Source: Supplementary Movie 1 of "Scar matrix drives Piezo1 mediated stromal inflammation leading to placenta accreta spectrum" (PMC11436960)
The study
The authors model the uterine scar left by cesarean surgery in culture. Human endometrial stromal fibroblasts are decidualized with hormone treatment for 4 days (then called dESFs) on a soft, flat gel (Physio) or a stiffer, nanowrinkled, collagen-rich gel (Scar). They then test how trophoblasts, the invading cells of the placenta, interact with them.

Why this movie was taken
It illustrates the basic spheroid assay. A spheroid of HTR8 cells (HTR8/SVneo, a human first-trimester extravillous trophoblast line) is placed on top of a dESF layer and filmed live. Single panel, phase contrast, no fluorescent marker shown. The printed clock runs from 0.0 to 24.0 h over 49 frames, so about 0.5 h per frame (inferred; the methods state every 2 h). The words "HTR8" and "dESF" are printed in the upper left; what they point to is unclear. The gel is not named in the file; the matching figure panel suggests Physio, but this is unsure. No scale bar is visible.

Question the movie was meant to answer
How do the HTR8 spheroid and the surrounding dESF layer change, if at all, over a day of contact?

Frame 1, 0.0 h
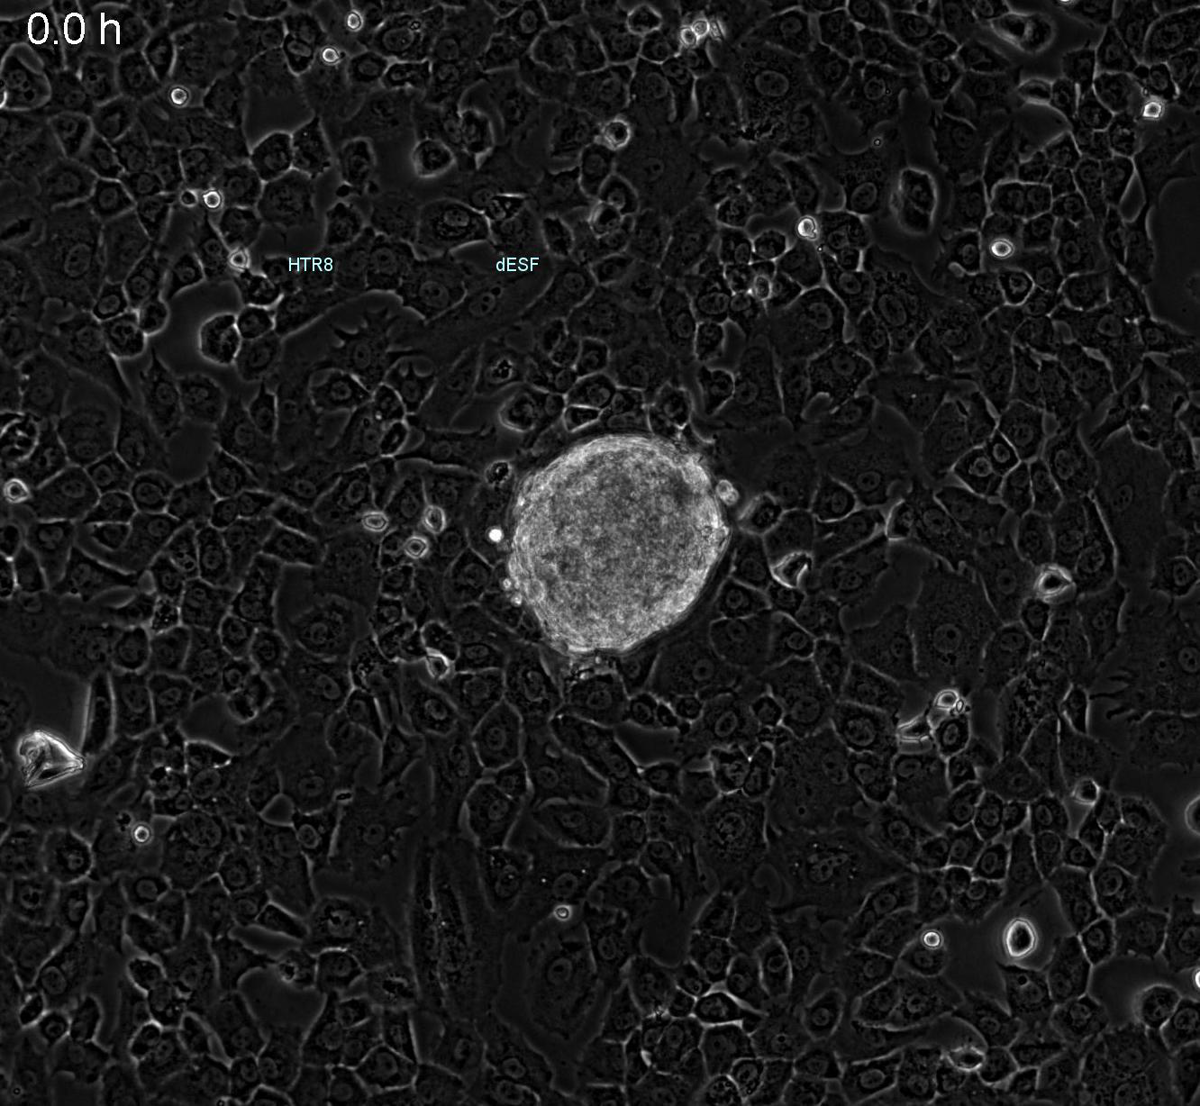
The decidua, the hormone-transformed lining of the uterus, both admits and restrains the placenta. In pregnancy, extravillous trophoblasts leave their anchoring columns and invade it, using integrin-based adhesion and matrix-degrading proteases, while decidual stromal cells shape their advance through the matrix, protease inhibitors and secreted signals. Here a ball of HTR8 trophoblasts stands in for the invading tissue and a sheet of decidualized fibroblasts for the host. The assay asks whether the trophoblasts attach and spread, and whether the stromal cells yield, resist or move themselves.

At the start, the trophoblasts still hold together: the spheroid is compact, thick enough to scatter light strongly, and bounded by a mostly smooth, rounded edge, as expected when cell–cell cohesion outweighs adhesion to the layer. A few rounded cells cling to its rim, but no trophoblast sheet extends outward. The slightly ragged lower edge could be early attachment or just loose cells. The stromal cells form a nearly continuous layer of mostly polygonal cells, a shape consistent with decidualization, though their sizes vary and some gaps remain. Scattered bright, round cells are probably dividing, dying or poorly attached. Without a label, trophoblasts that leave the spheroid may be hard to tell from stromal neighbours.

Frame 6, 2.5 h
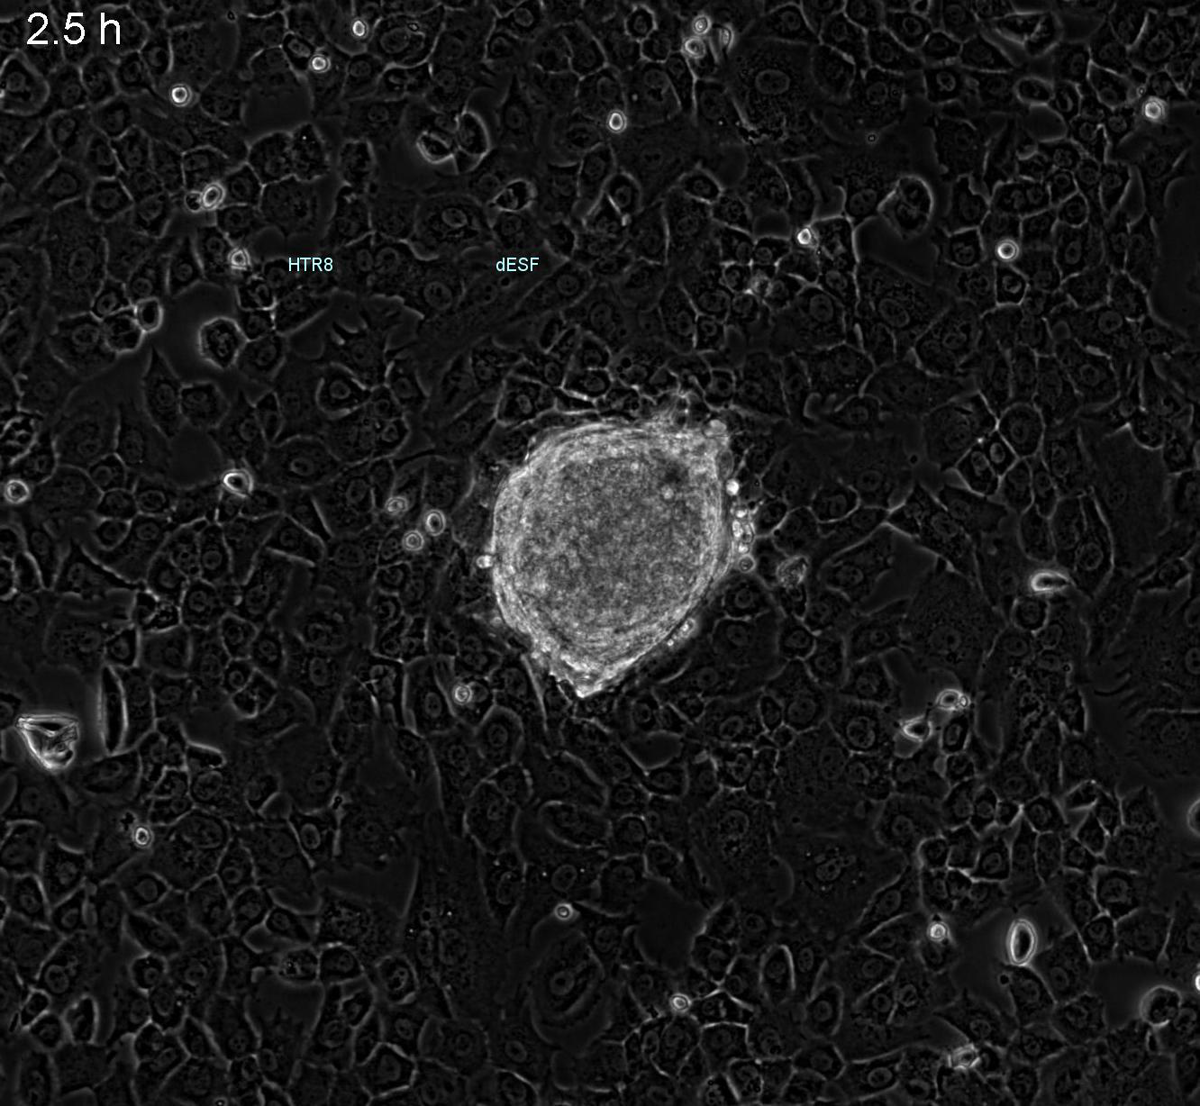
The trophoblasts are changing from clinging mainly to one another to gripping what lies beneath them. Within the first hour, the spheroid's lower edge puts out short, spiky processes. By 2.5 h, that edge and the upper right shoulder are drawn into corners, suggesting local anchor points where integrin adhesion and actomyosin traction pull against the ball's cohesion. The lower corner grows from the ragged edge seen at the start, so early attachment now looks likelier there than loose cells.

The spheroid's footprint enlarges by roughly two fifths, too fast for division alone, so it is probably settling and flattening. Its thick core remains intact, and its rim now shows curved, layered lines, perhaps stretched surface trophoblasts; stromal cells drawn against it are possible too. Small round bodies gathering on the right flank may be loosened or dying cells. The distant stromal layer stays largely in place, and no clear zone opens around the spheroid.

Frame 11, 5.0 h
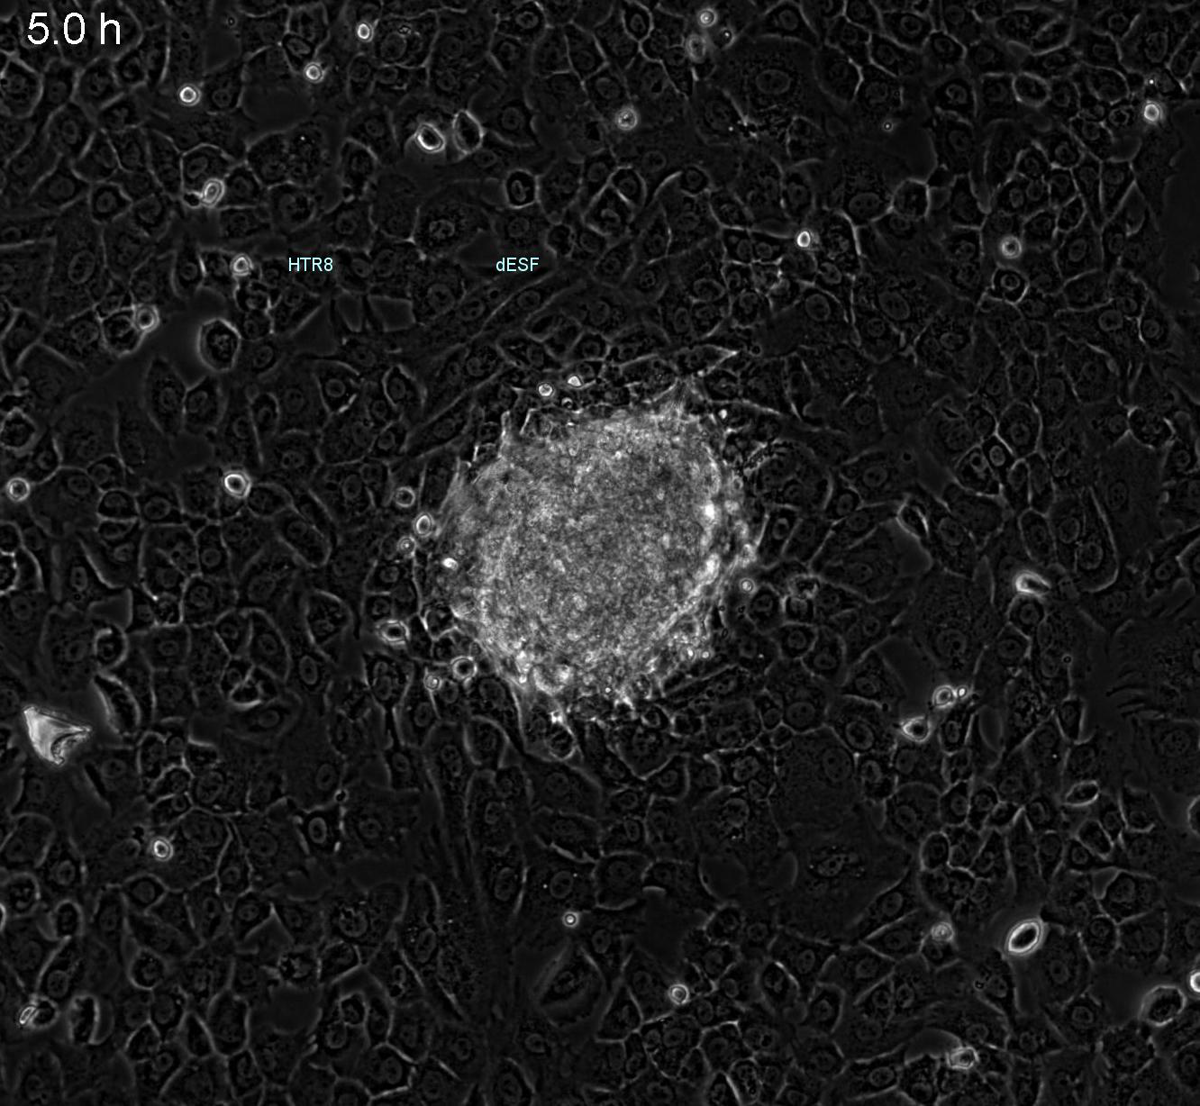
The trophoblasts are moving from a few anchor points to spreading around nearly the whole perimeter, like a droplet beginning to wet a surface. The two drawn-out corners blend into a broader outline by 3.5 h as short processes appear along most of the edge. From about 4 h, a thin, ragged apron extends from the left flank, where the advance is greatest. The footprint grows by very roughly 40–50% over the interval, still too fast for division alone, so cells are probably sliding outward and down from the ball, driven by actin-rich protrusions and traction.

The curved rim layers fade first on the left and last longer on the right, which favours surface trophoblasts loosening as the ball flattens. The thick core persists.

The host layer begins to yield at the contact. Cells bordering the mound shift outward, most clearly above and less so on the left, and a small cell-free space just below the ball is occupied by 4.5 h. Pushing is therefore likely, although the apron may also cover some stromal cells. Some bordering cells look elongated along the rim; more distant cells change little.

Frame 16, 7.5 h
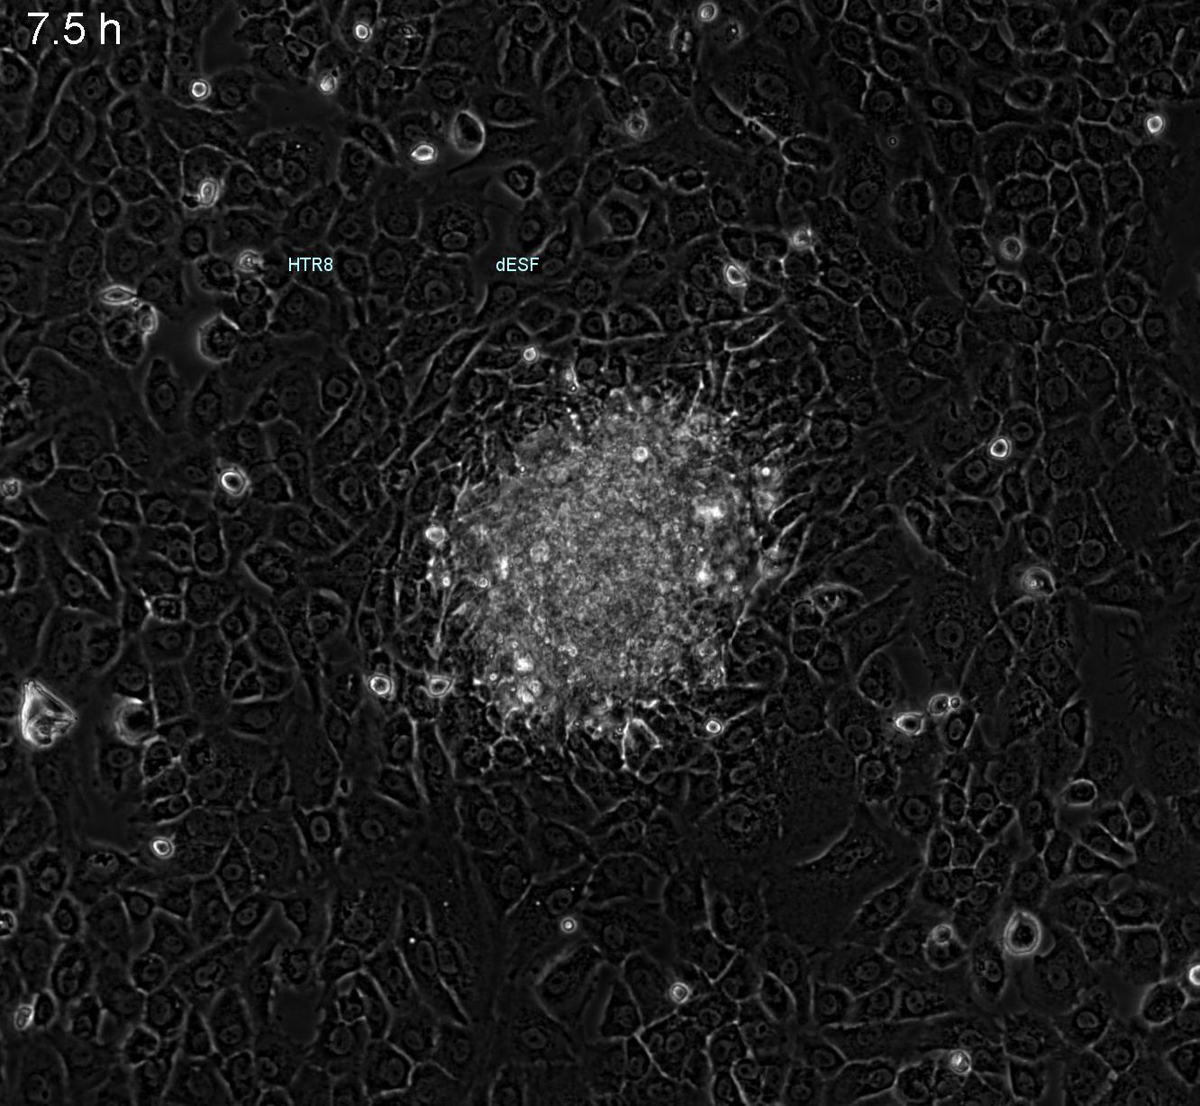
The trophoblasts are now mostly dismantling the ball rather than gaining ground: the footprint grows only modestly, roughly 10–20%, while the thick mass relaxes. The curved rim layers on the right stay sharp until about 5.5 h, break up from 6 h and are gone by 7.5 h, leaving an evenly grainy mound without a clear shoulder. This supports surface trophoblasts loosening as the ball flattens, probably as substrate adhesion and traction overcome the cortical tension that kept it round. Bright round cells on the mound may be rounding for division, dying or being squeezed out.

Just below the mound, a broad, flat cell becomes a touching round pair at 6.5 h and has flattened again by 7.0 h, as in division; whether it is trophoblast or stromal is unclear.

At the edge, small, thin cells fringe the mound. Beyond them, elongated cells line up in arcs along the upper left and right flanks, more distinctly than at 5 h, and the neighbouring layer shifts outward on every side, by roughly a quarter to half a cell width. No bare gap opens, so the host layer is being at least partly displaced and compressed, though some overgrowth remains possible.

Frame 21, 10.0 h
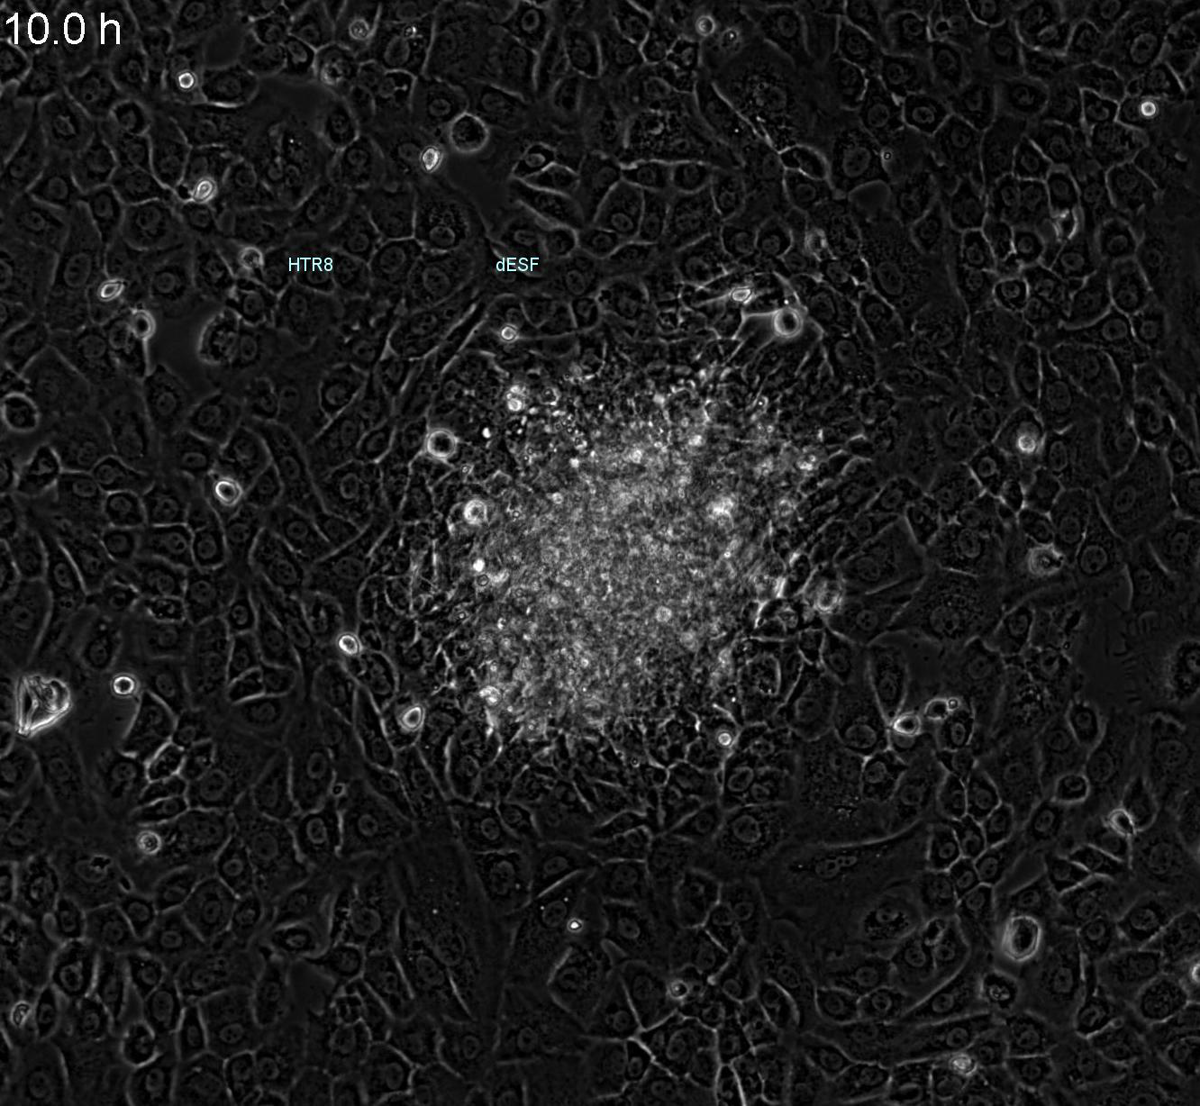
The trophoblasts are changing from a mound with an edge into a spreading, multicellular sheet. The footprint gains roughly a tenth to a fifth, most visibly toward the upper right, where the margin frays from 8.5 h into small, spiky cells. Along the top, the thick mass thins into a fringe of small cells and bright granules, so the mound is probably feeding cells outward as cohesion gives way to traction; its centre remains piled up. The granules could be debris or fragments of dying cells.

The host layer keeps yielding: attached cells next to the belt move outward on all sides, most above, while distant cells barely move. Motion that fades with distance fits a layer compressed from its inner edge. Pushing by trophoblasts or active stromal retreat could both do this, and overgrowth may occur too.

Off the upper right rim, a large, flat cell rounds up at 8.0 h, and by 8.5 h two smaller cells lie in its place, as in mitosis. It lay ahead of the mound beforehand, so a stromal origin is possible. Division probably adds little to this spread.

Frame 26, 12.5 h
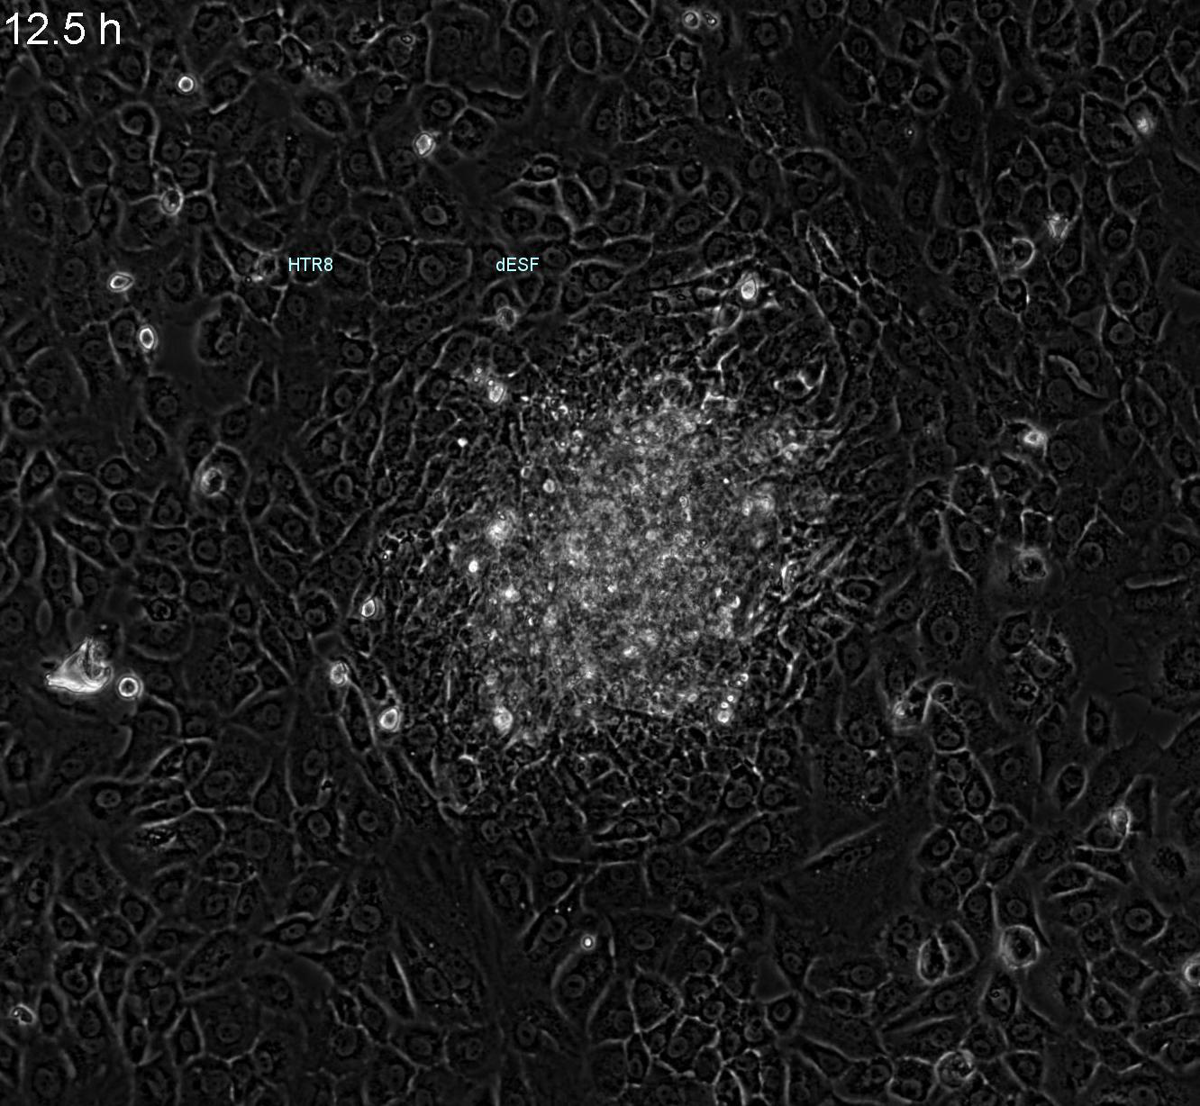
The trophoblasts are now trading height for breadth. The thick centre barely enlarges but becomes less bright and more granular, as expected if piled cells keep draining into a thinner layer. Around it, the belt of small, crowded cells widens, most clearly along the left flank and below. Substrate traction probably still drives this.

Division is more evident than before. At the upper left rim, a rounded cell becomes a touching pair by 10.5 h, and the pair is no longer distinguishable by 11.0 h. A round cell at the upper right also doubles at 10.5 h, and a neighbour that stays round until 11.5 h splits at 12.0 h. Identity is unproven: decidualized stromal cells are generally thought to divide little, which favours HTR8 cells, but the first upper right cell was a flat cell in the bordering layer before it rounded. These few divisions add cells without explaining the whole spread.

Elongated cells now trace a clearer arc around the upper right, and the bordering layer moves outward on every side by about a quarter of a cell width or more. This fits continued displacement of the host layer, though some overgrowth remains possible.

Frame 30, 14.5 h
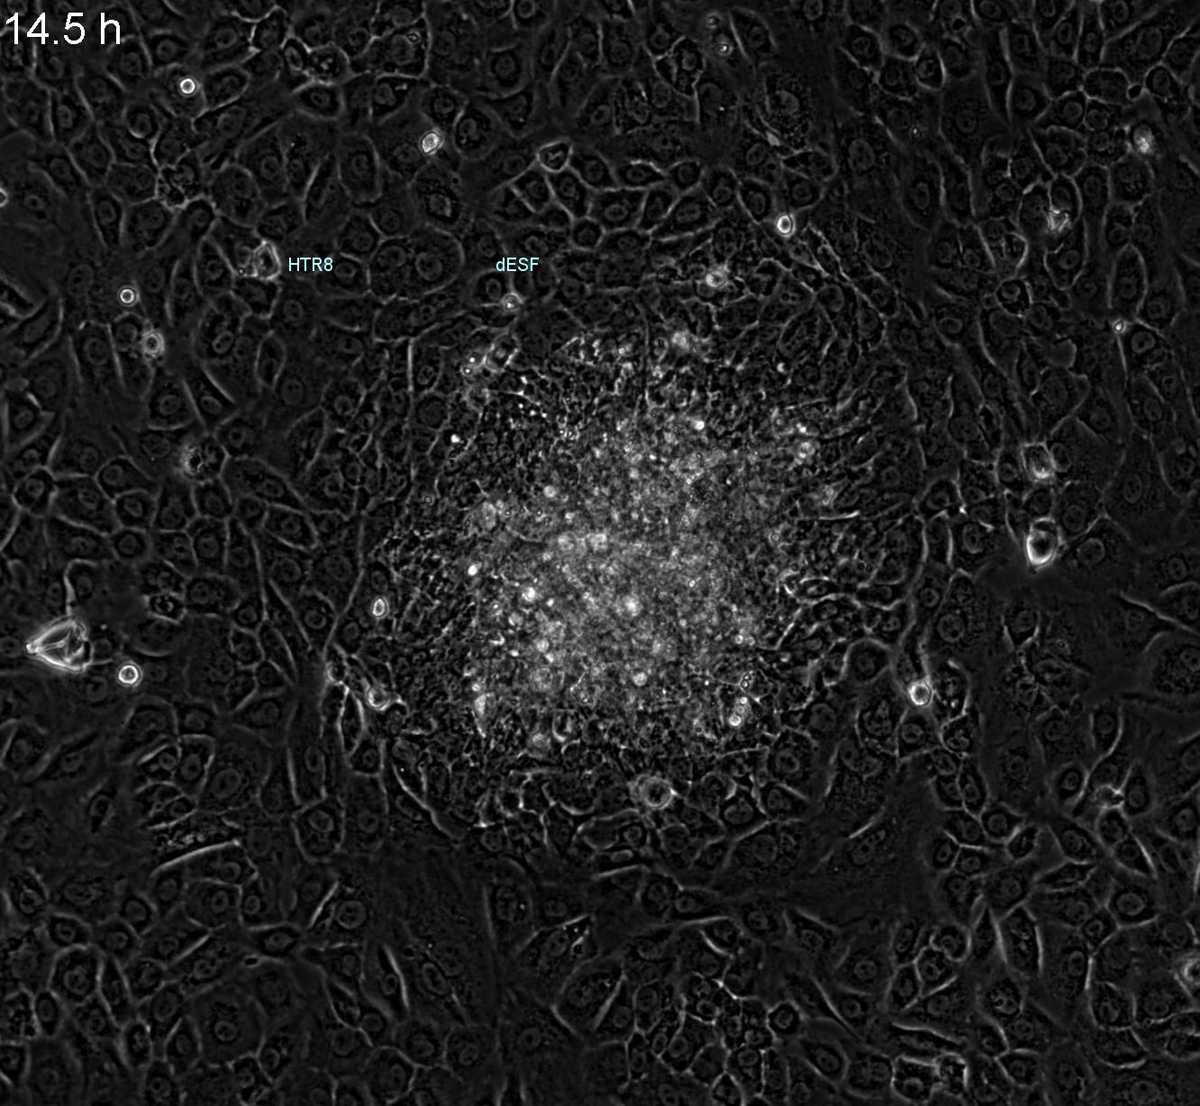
The trophoblasts keep draining from the mound into the sheet, now most visibly along its upper side. There the thick mass draws back and leaves a thinner belt of small cells and bright granules, while the core becomes patchier and round cells stand out within it. On the right flank, slender, bright-edged cells seen until about 13.0 h give way by 14.5 h to a mesh of small, flatter cells, probably as they spread and settle onto the layer, though cells could also have moved through.

Above the mound, two small, bright round bodies lie side by side at 13.0 and 13.5 h; one is still compact and bright at 14.0 h while the other has faded. They are smaller than the dividing pairs seen earlier, so loose or dying cells are as likely as a division. A large cell newly rounded below the mound at 14.5 h may be entering mitosis or losing adhesion.

The attached host layer moves outward on all sides, about half as fast on the left. Bright round cells on the left move in mixed directions, some slightly inward, but they are probably loosely attached and report little about the layer beneath.

